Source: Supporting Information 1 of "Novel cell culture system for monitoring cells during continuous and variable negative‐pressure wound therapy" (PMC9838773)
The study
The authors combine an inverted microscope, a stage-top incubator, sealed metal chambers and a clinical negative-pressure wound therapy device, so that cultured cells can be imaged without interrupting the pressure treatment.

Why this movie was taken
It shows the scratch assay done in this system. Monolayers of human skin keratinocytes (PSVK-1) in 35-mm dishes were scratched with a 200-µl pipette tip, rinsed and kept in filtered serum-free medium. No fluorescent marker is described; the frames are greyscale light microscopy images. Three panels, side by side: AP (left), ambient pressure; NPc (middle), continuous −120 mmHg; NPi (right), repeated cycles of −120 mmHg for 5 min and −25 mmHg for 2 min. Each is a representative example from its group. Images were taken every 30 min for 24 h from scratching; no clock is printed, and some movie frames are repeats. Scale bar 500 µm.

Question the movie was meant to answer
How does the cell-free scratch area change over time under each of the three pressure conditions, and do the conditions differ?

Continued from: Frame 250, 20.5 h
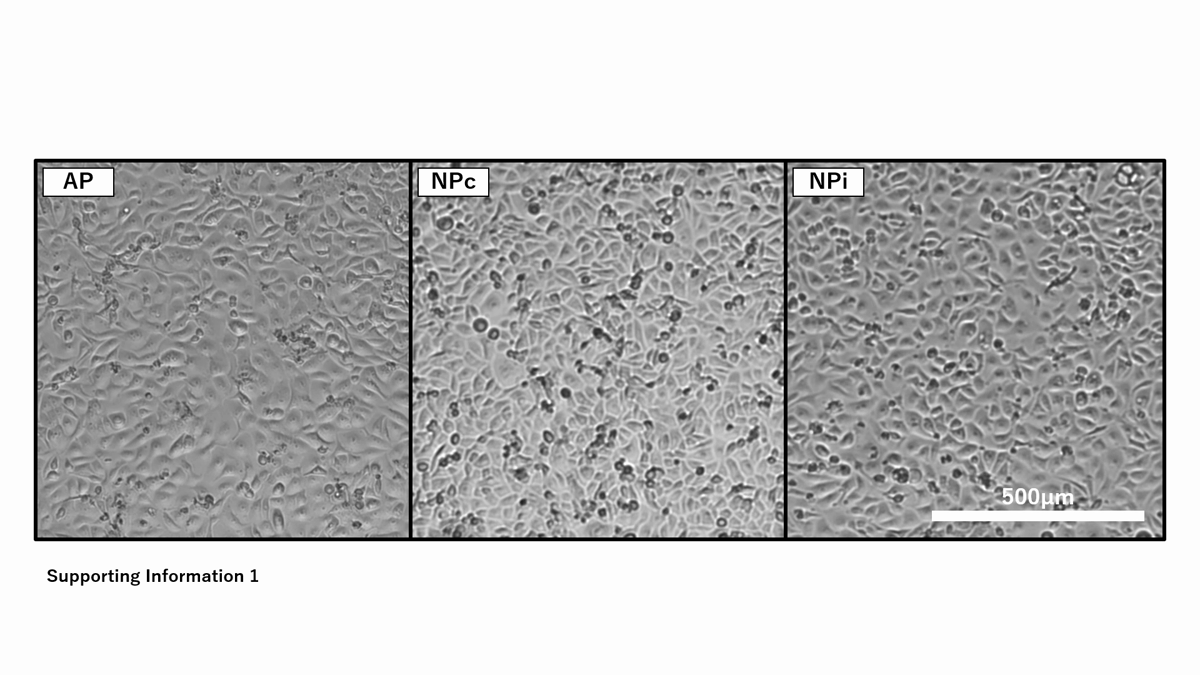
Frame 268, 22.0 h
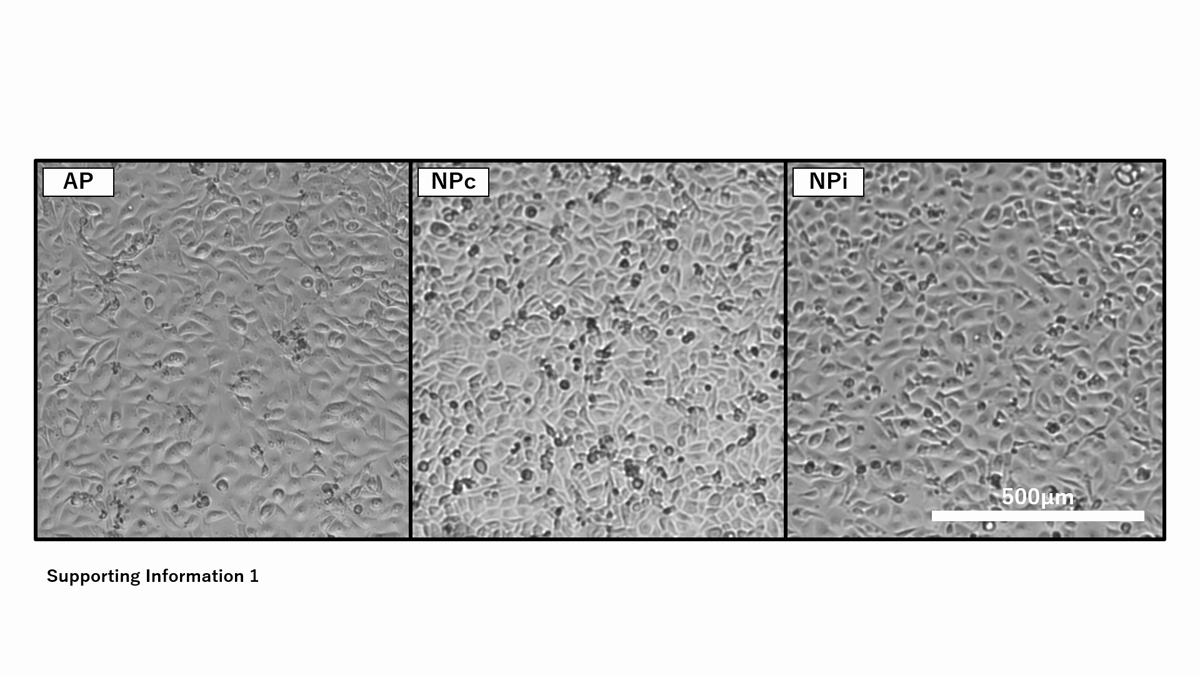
The unusually large NPc sphere probably divides, supporting the view that broad spreading need not mean cell-cycle exit. It gives way to an irregular knot of dark bodies at 21.0 h, a smaller round body remains at 21.5 h, and it is no longer distinct among flat cells at 22.0 h. That fits daughters separating and respreading, but no clean pair is resolved, so a multipolar division, fragmentation or partial detachment remains possible.

Not all rounded cells follow this course. The smaller round cell beside the sphere, the dark cell below the very broad one and a large oval cell in the upper layer all persist for 1.5 h, favouring delayed mitosis or weak attachment. The very broad cell remains flat, while the dark clusters keep regrouping over a layer that stays closed.

AP's lower pocket is still covered by broad cells. NPi cells look blurred at 21.5 h and spread again at 22.0 h, another focus change. Neither layer shows clear further closure, so the system is mainly maintaining and rearranging its cover.

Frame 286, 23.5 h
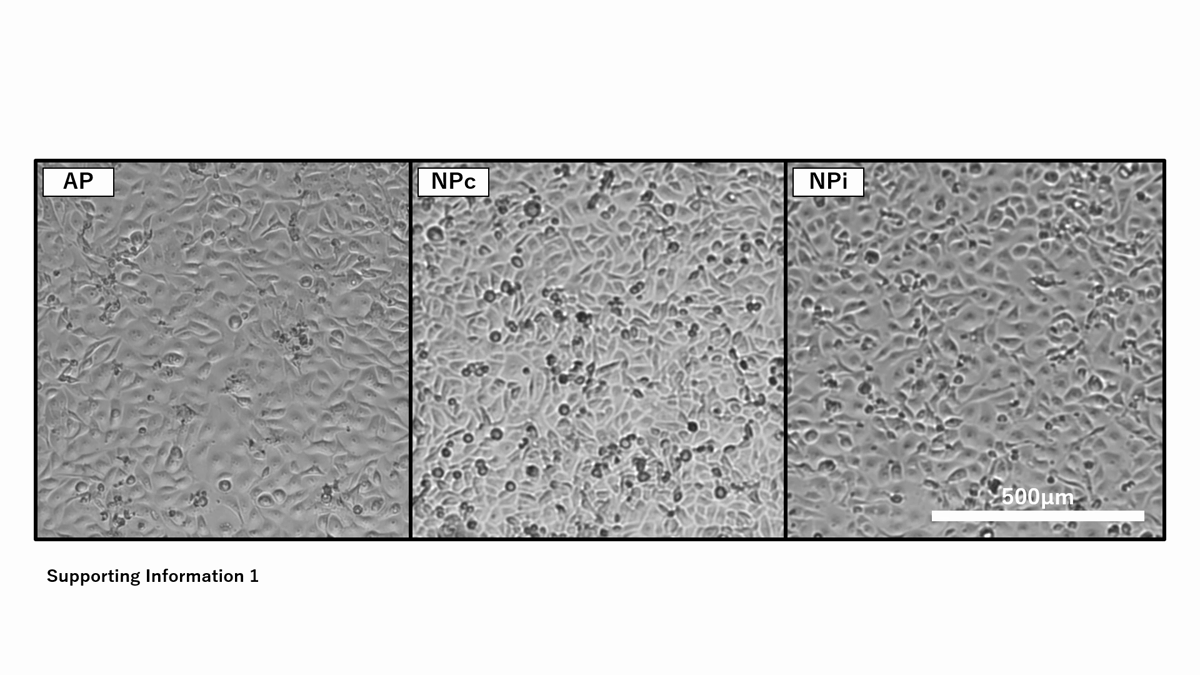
NPc keratinocytes keep entering mitosis within a layer that stays closed, though not every rounded cell finishes. Low in the former wound, an oval cell rounds up by 22.5 h and becomes a touching pair by 23.0 h, probably another division. Beside the very broad cell, left of mid-wound, a pair stands by 22.5 h where flat cells lay, then becomes a short row of small round bodies still present at 23.5 h. That may be neighbouring divisions, slow respreading or loose cells gathering. Near the top, a large cell rounds up by 23.0 h without dividing. The large oval cell in the same upper layer has now persisted for about 4 h, and the smaller round cell that stood beside the former sphere for about 3.5 h, favouring arrest or weak attachment over normal mitosis.

The dark clusters still regroup. AP's lower pocket remains covered by broad cells, and NPi's brief blur at 23.0 h is focus again.

Over the movie, all three wounds become largely covered: NPc earliest despite its wider start, AP last. Survivors in the NPc gap and single fields prevent attributing this order to pressure.

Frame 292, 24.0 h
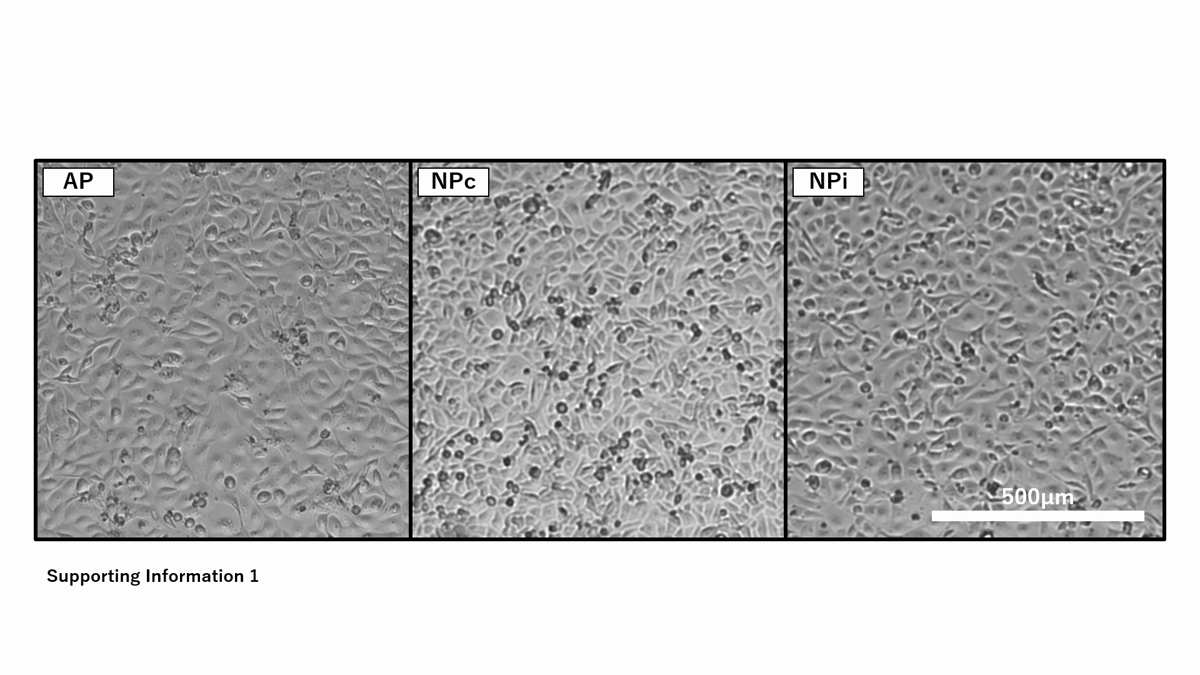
The NPc keratinocytes end the movie still dividing within a closed layer. Two round cells low in the former wound and an oval one in the upper layer each become a touching pair in place by 24.0 h, fitting cytokinesis. Nearby, an earlier lower pair is no longer distinct, while the short row of round bodies left of mid-wound flattens, favouring respreading daughters over the loose gathering considered at 23.5 h. The two large rounded cells near the top remain single, consistent with delayed mitosis or weak attachment. The very broad cell stays flat.

AP's lower pocket keeps its cover of broad cells, and neither AP nor NPi shows measurable further closure in this half hour. Coverage appears to have plateaued in all three, with migration having done most of the work early and division probably adding cells afterward. The panels differ mainly in timing, which this single example of each cannot assign to pressure.

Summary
Scratching gives keratinocytes a free edge. Edge cells probably pull forward by actin-driven protrusion and integrin grip, while junctions draw followers along. The sheets crept inward from the first hour with no clear lag, AP at a nearly constant pace while NPc and later NPi sped up. NPc and NPi advanced at first mainly from one side. As fronts advanced, they loosened into leaders and small groups in all three dishes, AP included from about 6.5 h, suggesting that edge traction exceeded cell–cell cohesion. Cells dislodged into the NPc gap survived, spread and crawled at about the pace of the margins, and the advancing fronts absorbed them.

Fronts began to meet at about 9.6–10.6 h. Early crossings in AP came apart, so contact did not mean a seal. NPc became a mosaic of apposed cells by 12.5 h and filled its last strip by about 17 h. NPi filled diffusely, while AP kept a sparse lower pocket that broad cells later covered. Probable divisions added cells in NPc, most clearly from about 13 h. Coverage had plateaued in all three by 24 h.

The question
The movie answers this partly. It clearly shows the cell-free area shrinking to near closure in every condition. Relative closure of AP, NPc and NPi was about 48%, 63% and 49% at 7.5 h, and 71%, 87% and 74% at 10.6 h. NPc narrowed faster even in absolute terms, despite its wider start. NPi matched AP until about 10.5 h, then pulled ahead: AP nearly stalled at about 74% at 11.5 h, when NPi had passed 80%. An unbroken cell-free channel through the field was lost by about 10 h in NPc and 11 h in NPi, but only at about 14 h in AP. At 12.5 h AP was about 80% closed and NPc was almost fully covered, with NPi close behind. By 24.0 h the difference has largely gone. Whether pressure caused it is unanswered: each condition has one field, NPc contained survivors, and NPi's focus varied.

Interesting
First, NPc keratinocytes repeatedly rounded up, formed touching pairs and mostly respread without serum. Division is likely, and may reflect immortalised-line behaviour or a suction effect; AP and NPi were not scored equally, and contrast and focus differ too much between panels to compare rates. EdU labelling and phospho-histone H3 staining in all conditions, with a mitomycin C control, would test its rate and contribution.

Second, every front shed loose cells, but NPi and NPc shed more than AP at 7.5 h (about 9, 11 and 7 detached bodies, with survivors included in NPc). Suction might weaken junctions: in human corneal epithelial cells, continuous −125 mmHg lowered membrane E-cadherin, p120 and ZO-1 and promoted migration [PMC13513308]. Here confidence is low, because the difference is small and comes from one field each. E-cadherin imaging, traction force microscopy and replicate tracking could test it; matching dissolved gas at ambient pressure would separate gas from mechanical effects.

Third, some NPc cells stayed round for hours (one near the top for about 6 h, a large oval one for at least 4 h), and dark clusters regrouped without flattening. In NPi, a tall leader instead flattened into a vesicle-filled disc. Persistence is fairly certain; the cause, mitotic arrest, weak attachment or death, is not. Live histone and annexin V or caspase reporters, followed by gentle washing, would tell.

